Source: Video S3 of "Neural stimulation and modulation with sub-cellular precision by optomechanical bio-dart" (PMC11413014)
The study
The authors make conical darts (average length 7.5 µm, tip about 170 nm, base about 3.1 µm) from the spikes of sunflower pollen grains. An 808 nm laser from a flat-end tapered optical fiber probe applies optical forces to a dart, and a micromanipulator positions the fiber. They test the darts as tools for pushing mechanically on cells, mainly neurons.

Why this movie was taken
It is a test on simple targets. Bright-field microscopy, no fluorescent marker. Two clips play one after the other: first "Bio-dart shooting toward nanoparticle" (the paper describes a 900 nm polystyrene particle), then "Bio-dart shooting toward RBC" (red blood cell; species not stated). The fiber end is at the left; a yellow arrowhead labels the bio-dart in the first clip. Scale bars 20 µm in both clips. No clock is visible in the frames supplied; "X 0.5" in the second clip probably means half-speed playback. Laser power and medium are not given for this movie.

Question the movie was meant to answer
How does the dart move relative to the fiber and the target, and what, if anything, happens to the particle and to the red blood cell?

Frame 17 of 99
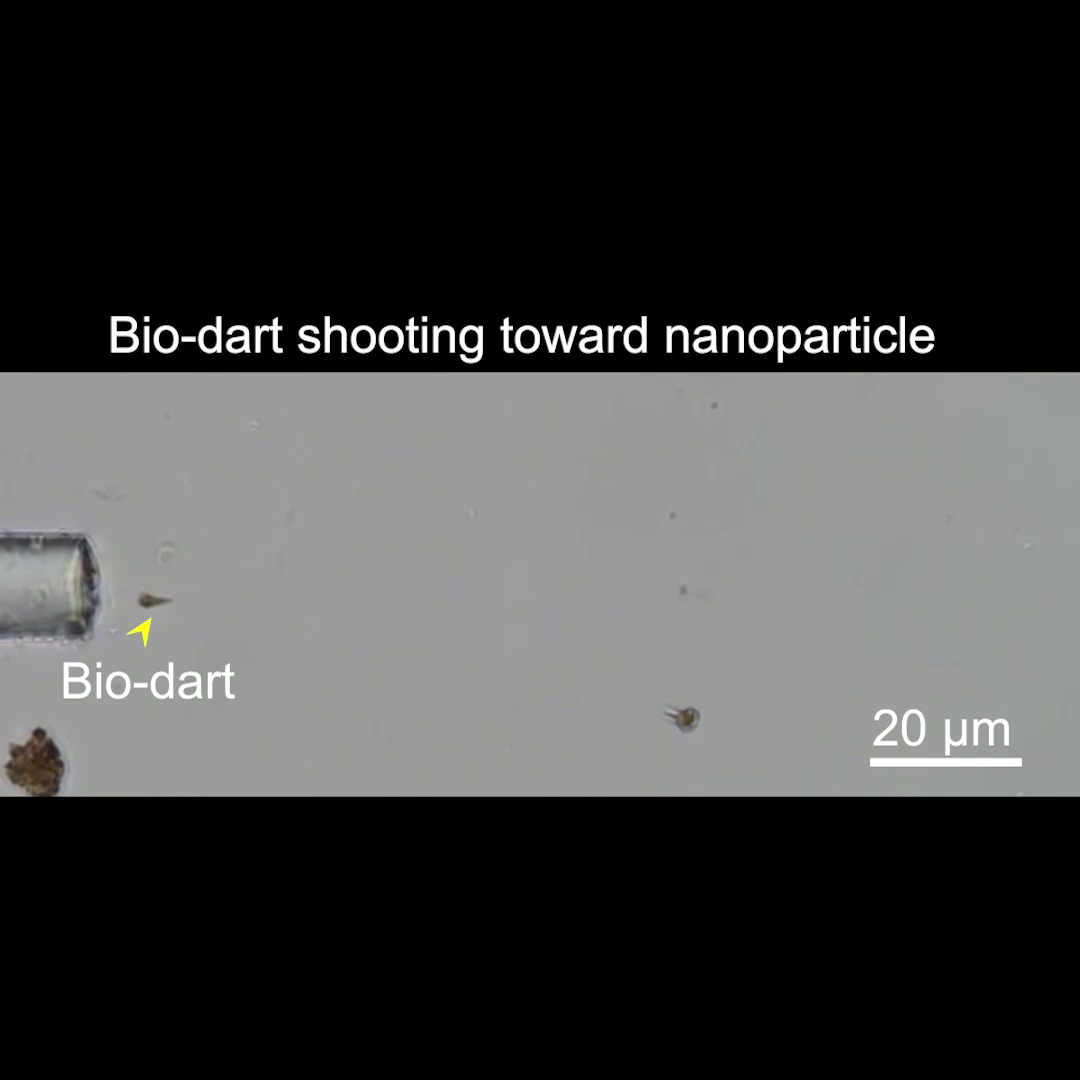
The projectile is a piece of plant cell wall: a spike from the outer coat (exine) of a sunflower pollen grain. Exine is built mainly of sporopollenin, a tough cross-linked polymer that protects pollen and, in the plant, forms spikes thought to help grains cling to pollinators. Cut free, the spike is a non-living, probably stiff cone whose fine tip could concentrate force on a small patch of a target.

The drive is optical. Light leaving the fiber should push the dart forward by scattering, while intensity gradients can draw it toward the beam axis and help keep it aligned; water drag should stop it almost at once when the force ends. The first clip tests this on an inert particle, the second on a red blood cell, whose thin membrane and spectrin skeleton normally let it deform and recover.

Here the dart sits about 5 µm beyond the fiber end, close to its axis, with its broad base toward the fiber and its tip pointing away, the orientation needed to strike tip-first. It measures roughly 5 µm, shorter than the study's average. Small specks lie tens of micrometres ahead, but none is marked as the target. The brown clump is probably pollen debris. One frame cannot show whether the laser is on or the dart is moving.

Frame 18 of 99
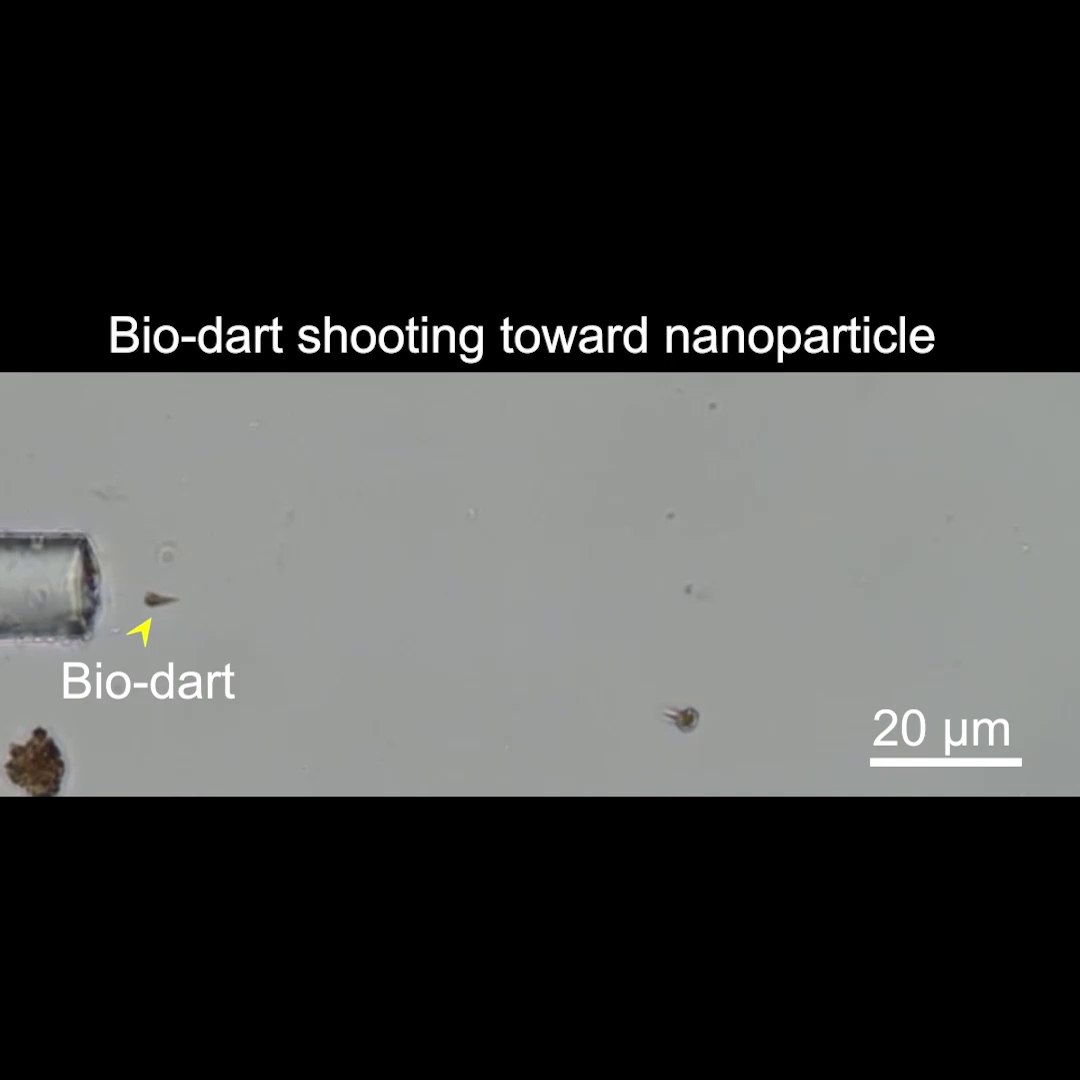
The dart has probably begun to respond to light from the fiber. It moves about 0.8 µm away from the fiber end, roughly a sixth of its own length, while the fiber stays put, so the growing gap is not the micromanipulator pulling back. Base and tip advance together and the tip keeps pointing forward, as expected if a rigid piece of exine is pushed from behind by scattered light and held near the beam axis.

A general current is a weaker explanation, because the faint ring-like object beside the dart barely moves and the distant specks do not all shift the same way. Brownian jitter or local flow from laser heating cannot be excluded from a single step.

One small speck near the dart's line, about 65 µm ahead, also shifts forward by roughly 0.7 µm. The dart is much too far away to have touched it, so this is probably diffusion, or possibly light acting on the speck directly.

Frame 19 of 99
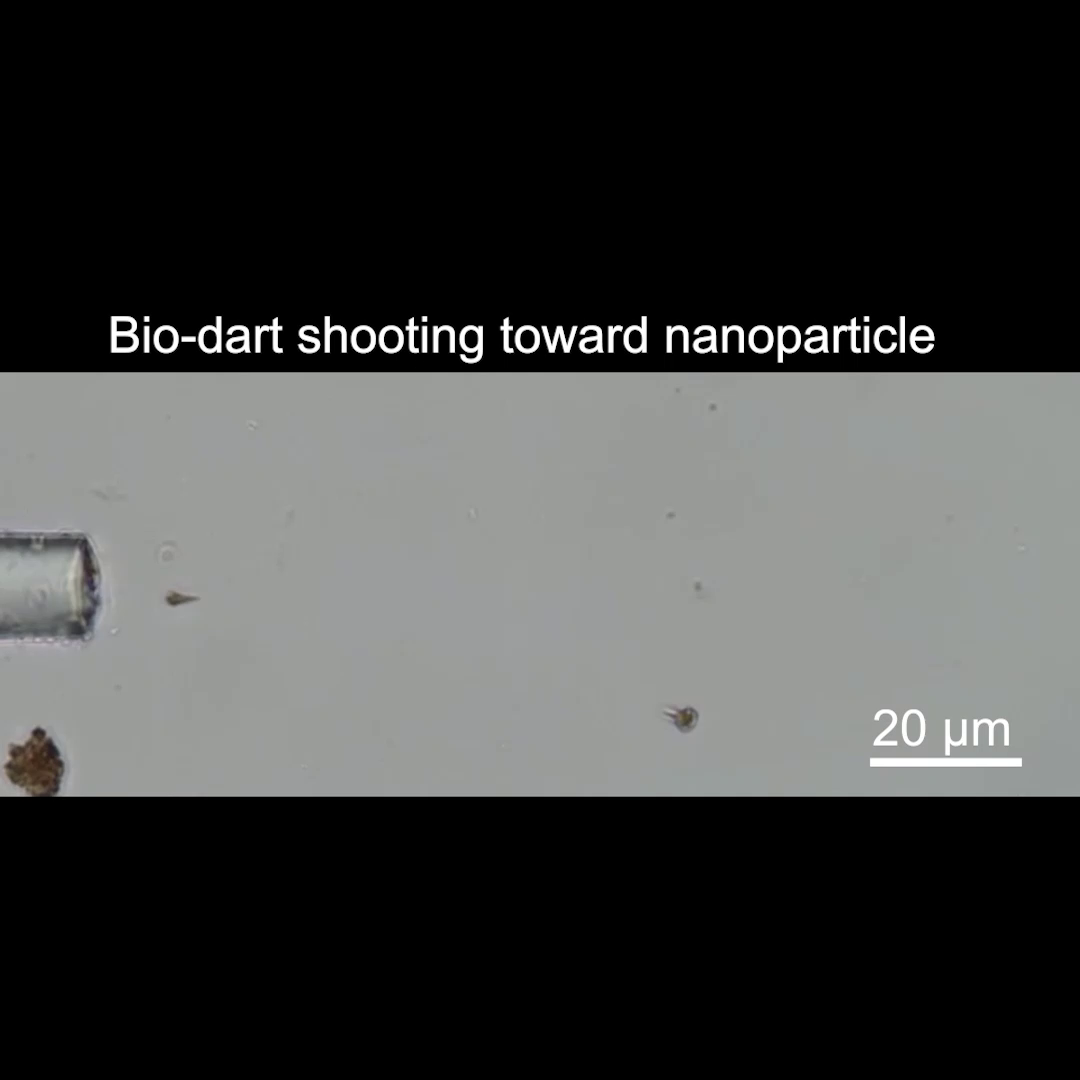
The dart is now clearly being driven, most likely by scattered laser light. It advances about 2.8 µm, more than three times the previous step and over half its own length, so its base is now nearly 9 µm from the stationary fiber. At this size water drag cancels inertia almost instantly, so the longer step means a stronger average force rather than built-up momentum. Perhaps the laser came on partway through the last interval, or its power was raised. The exine cone stays tip-first with almost no sideways drift, consistent with the beam holding it in line.

A jump this large and straight makes Brownian jitter unlikely. The ring-like object beside the dart again stays put, which argues against a broad current, unless it is stuck to the glass.

The speck far ahead, close to the fiber axis, moves forward again by about 1.3 µm, while an off-axis neighbour stays still. I earlier favoured diffusion; direct pushing by the light now seems more likely. The dart remains over 60 µm away and has touched nothing.

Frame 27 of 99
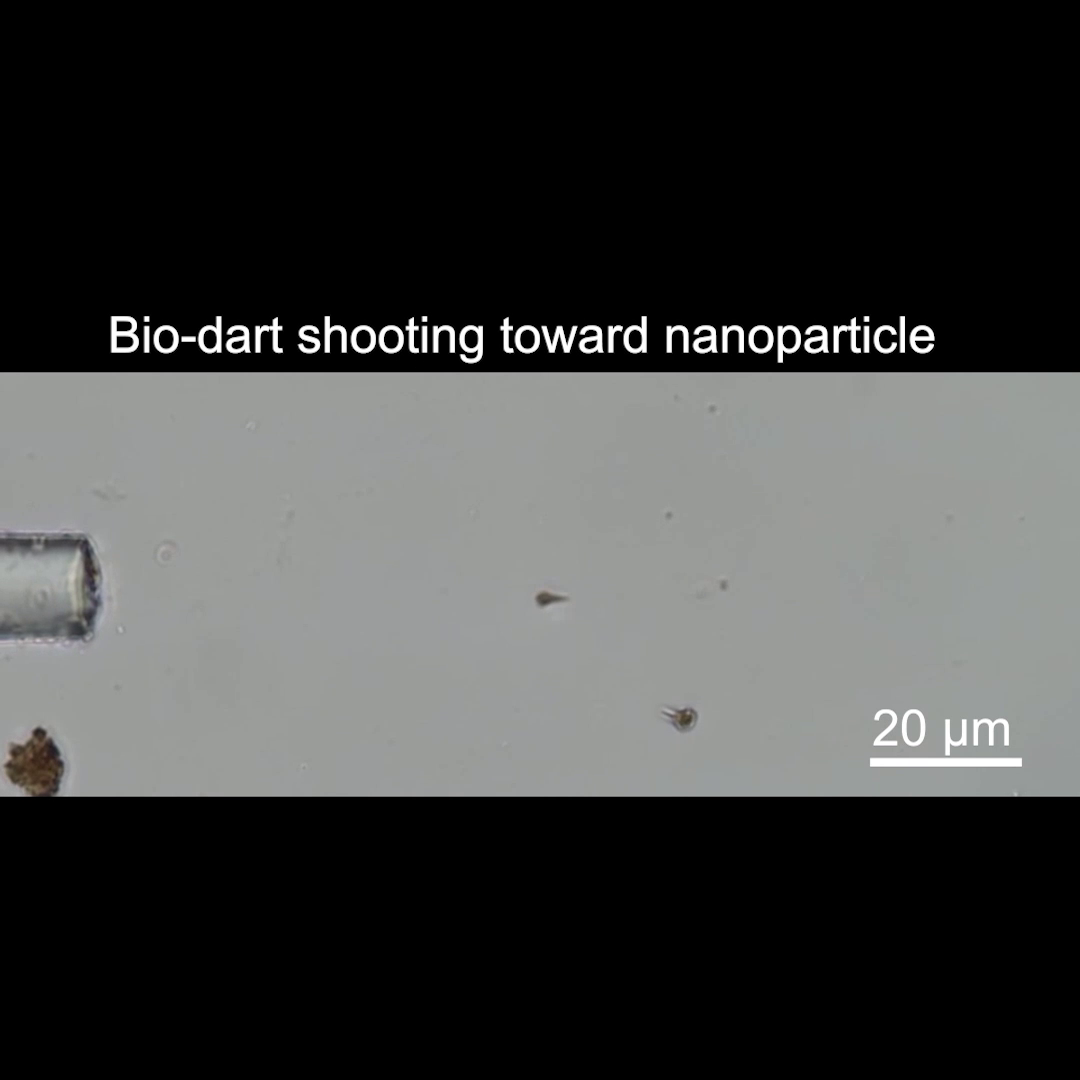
Scattered light drives the exine dart about 49 µm down the beam, but its speed is not constant. Its steps grow to about 8 µm per frame between roughly 15 and 40 µm from the fiber, then shrink to about 3 to 3.5 µm per frame by the end. One step between these phases, of 11 µm, is probably a gap in the frames rather than a burst: another video of the study, apparently of the same shot, covers that stretch no faster than the next one. Because drag makes speed track force, the push must have weakened. The likeliest reason is that light spreads after leaving the flat fiber, so less of it hits the dart farther out; a drop in laser power could look the same. The last steps edge up from 2.8 to 3.6 µm, so the decline is not perfectly smooth.

The cone stays tip-first and drifts sideways very little, so its alignment holds even about 58 µm from the fiber.

The speck ahead keeps creeping forward, about 3 µm in all, while its off-axis neighbour barely moves. That strengthens the case for direct light pressure, and its size of roughly 1 µm makes it probably the target particle. The dart gains on it because it is pushed faster, closing the gap from about 66 to 21 µm. They have not touched, and the particle lies nearly 2 µm off the dart's line, so a direct hit is not assured.

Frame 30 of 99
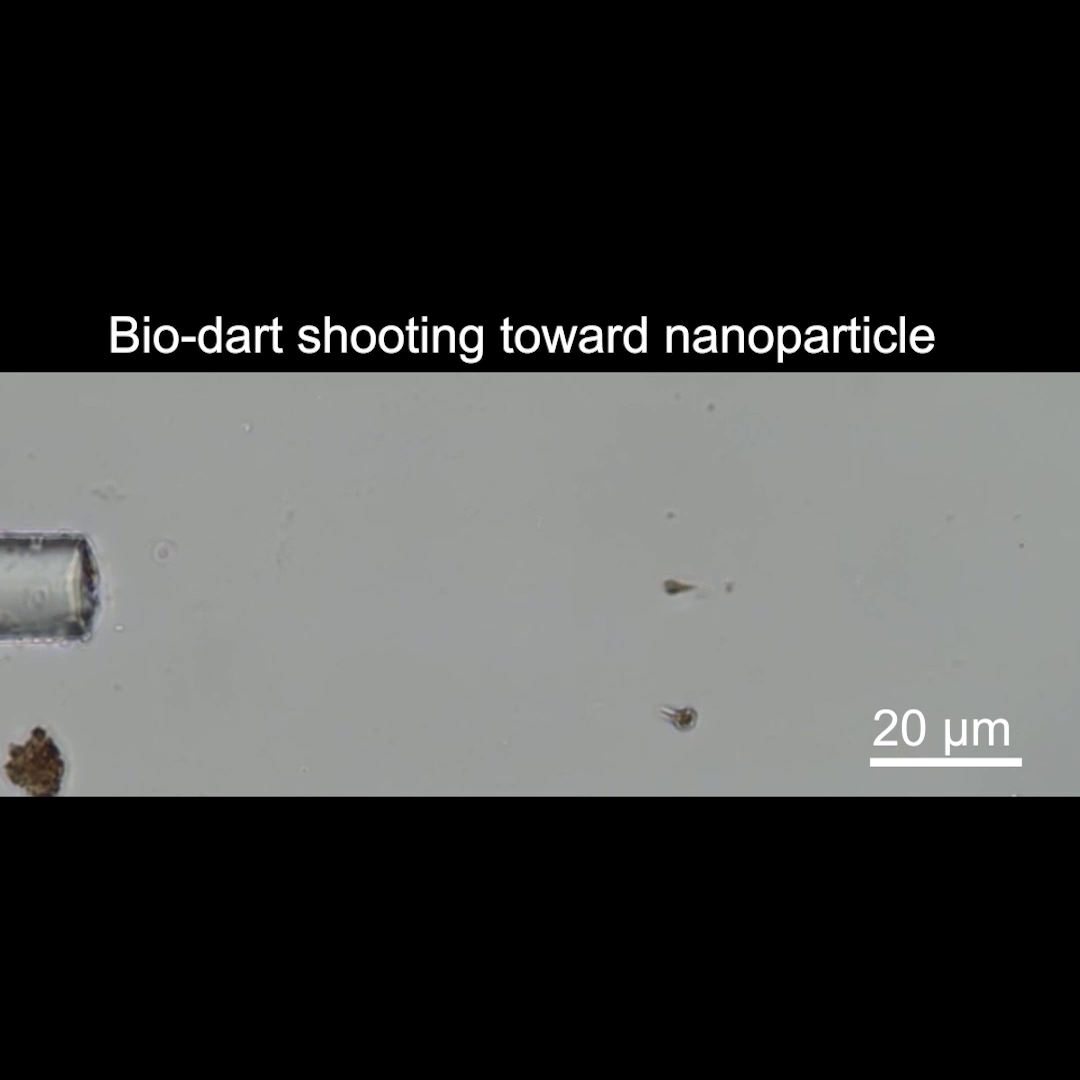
The exine dart slides sideways onto the beam axis and gains a little speed, as gradient forces drawing it into brighter light would produce. It advances about 17 µm in steps of roughly 4, 9 and 4.5 µm while moving about 1.5 µm sideways, ending on the fiber's geometric axis. The first and last steps are only modestly longer than the 3.6 µm just before them, so the gain is slight. The long middle step is uncertain: forward and sideways travel both roughly double in it, as they would if a frame were missing, although the particle shows no matching jump. A brief change in laser power could also lengthen it.

The label confirms that the speck ahead is the 900 nm particle. It creeps forward only about 0.7 µm, so the gap shrinks from about 21 to 4 µm. The tip now points almost straight at it, making a direct hit more likely, but without contact the particle's motion probably still reflects light pressure, perhaps with some water pushed ahead of the dart.

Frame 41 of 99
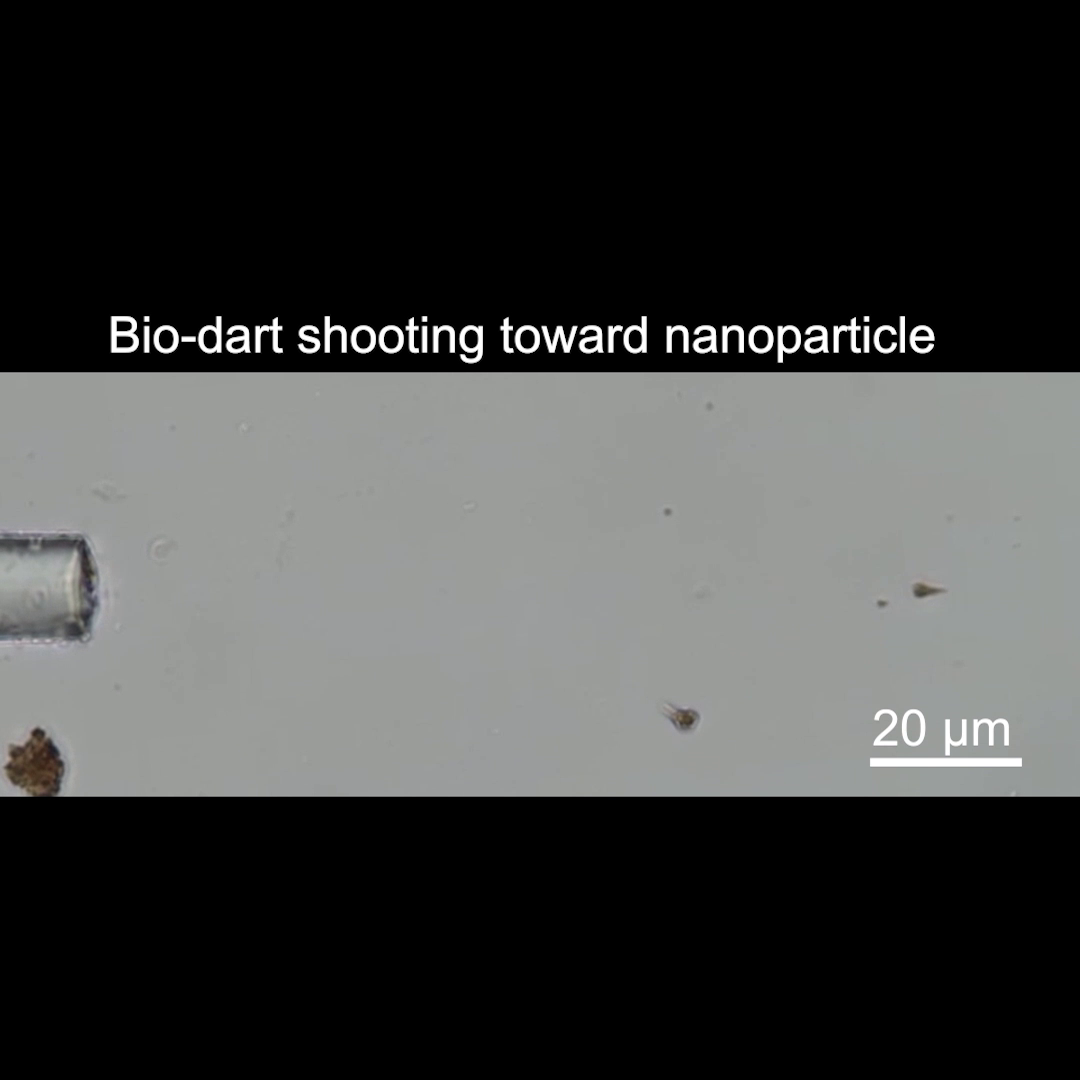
The dart reaches the particle, pushes it, then loses it sideways and passes it. Once the tip arrives, cone and particle travel together for about 15 µm, averaging roughly 3 µm per frame. The particle had been creeping at about 0.2 µm per frame and the off-axis speck hardly moves, so this ride is driven by the dart rather than by light pressure or a current. Direct contact is likely, though bright field cannot exclude a thin water film between them.

The push is unstable: a fine tip against a small, probably round particle gives little sideways support, so a slight off-centre contact lets the particle slip along the cone's flank and out, ending about 2 µm off the dart's line. It then slows to about 0.6 µm per frame, as expected when water drag ends the ride, and shows no sign of sticking to the exine. Its remaining drift is probably light pressure or the dart's wake.

The dart continues tip-first, 33 µm in all. It slows from nearly 4 to about 2 µm per frame, but does not show sustained recovery once the particle is gone, so the load probably adds little drag and weakening light is the likelier cause. An isolated 4 µm step after release is probably uneven frame timing.

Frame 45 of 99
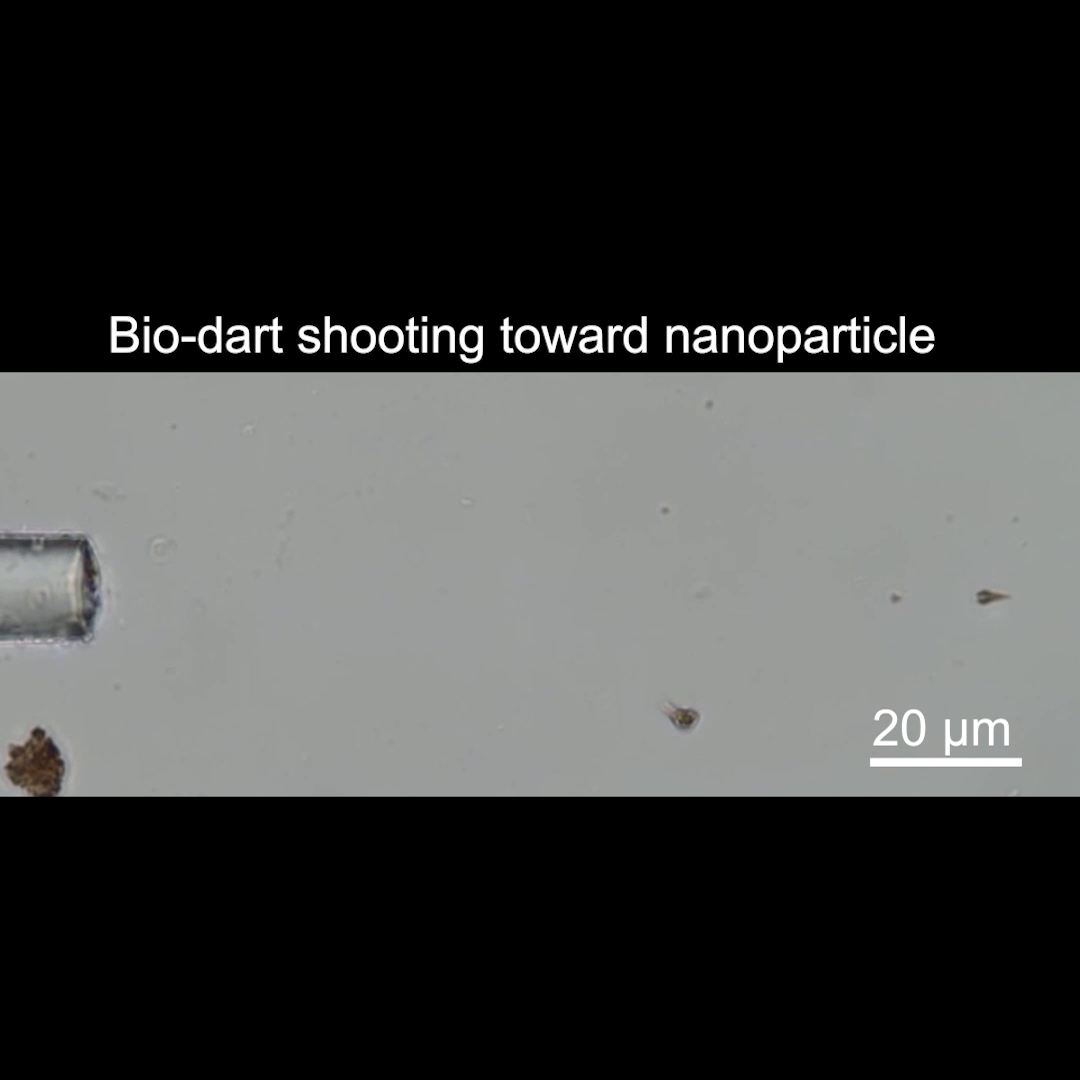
The particle is now clearly free of the exine dart, and both are still being pushed by light. The dart advances about 8.5 µm tip-first, ending nearly 116 µm from the fiber end, while the particle creeps only about 1.8 µm and falls from about 9 to 15 µm behind the tip. Nearby off-axis specks stay almost still, so a current is unlikely. Because the particle keeps moving as the dart leaves, light pressure now explains its drift better than the dart's wake, one of my earlier suggestions.

The two also converge sideways: their offset of nearly 2 µm almost disappears. Gradient forces drawing both toward one bright line, slightly off the fiber's geometric axis, would do this, though diffusion may contribute.

The dart has slowed to about 1.6 µm per frame, consistent with spreading light, then takes a 3.4 µm step. The particle's step grows too, which suggests uneven frame timing or a change in laser power. The dart's base now looks notched, perhaps through roll or a focus change.

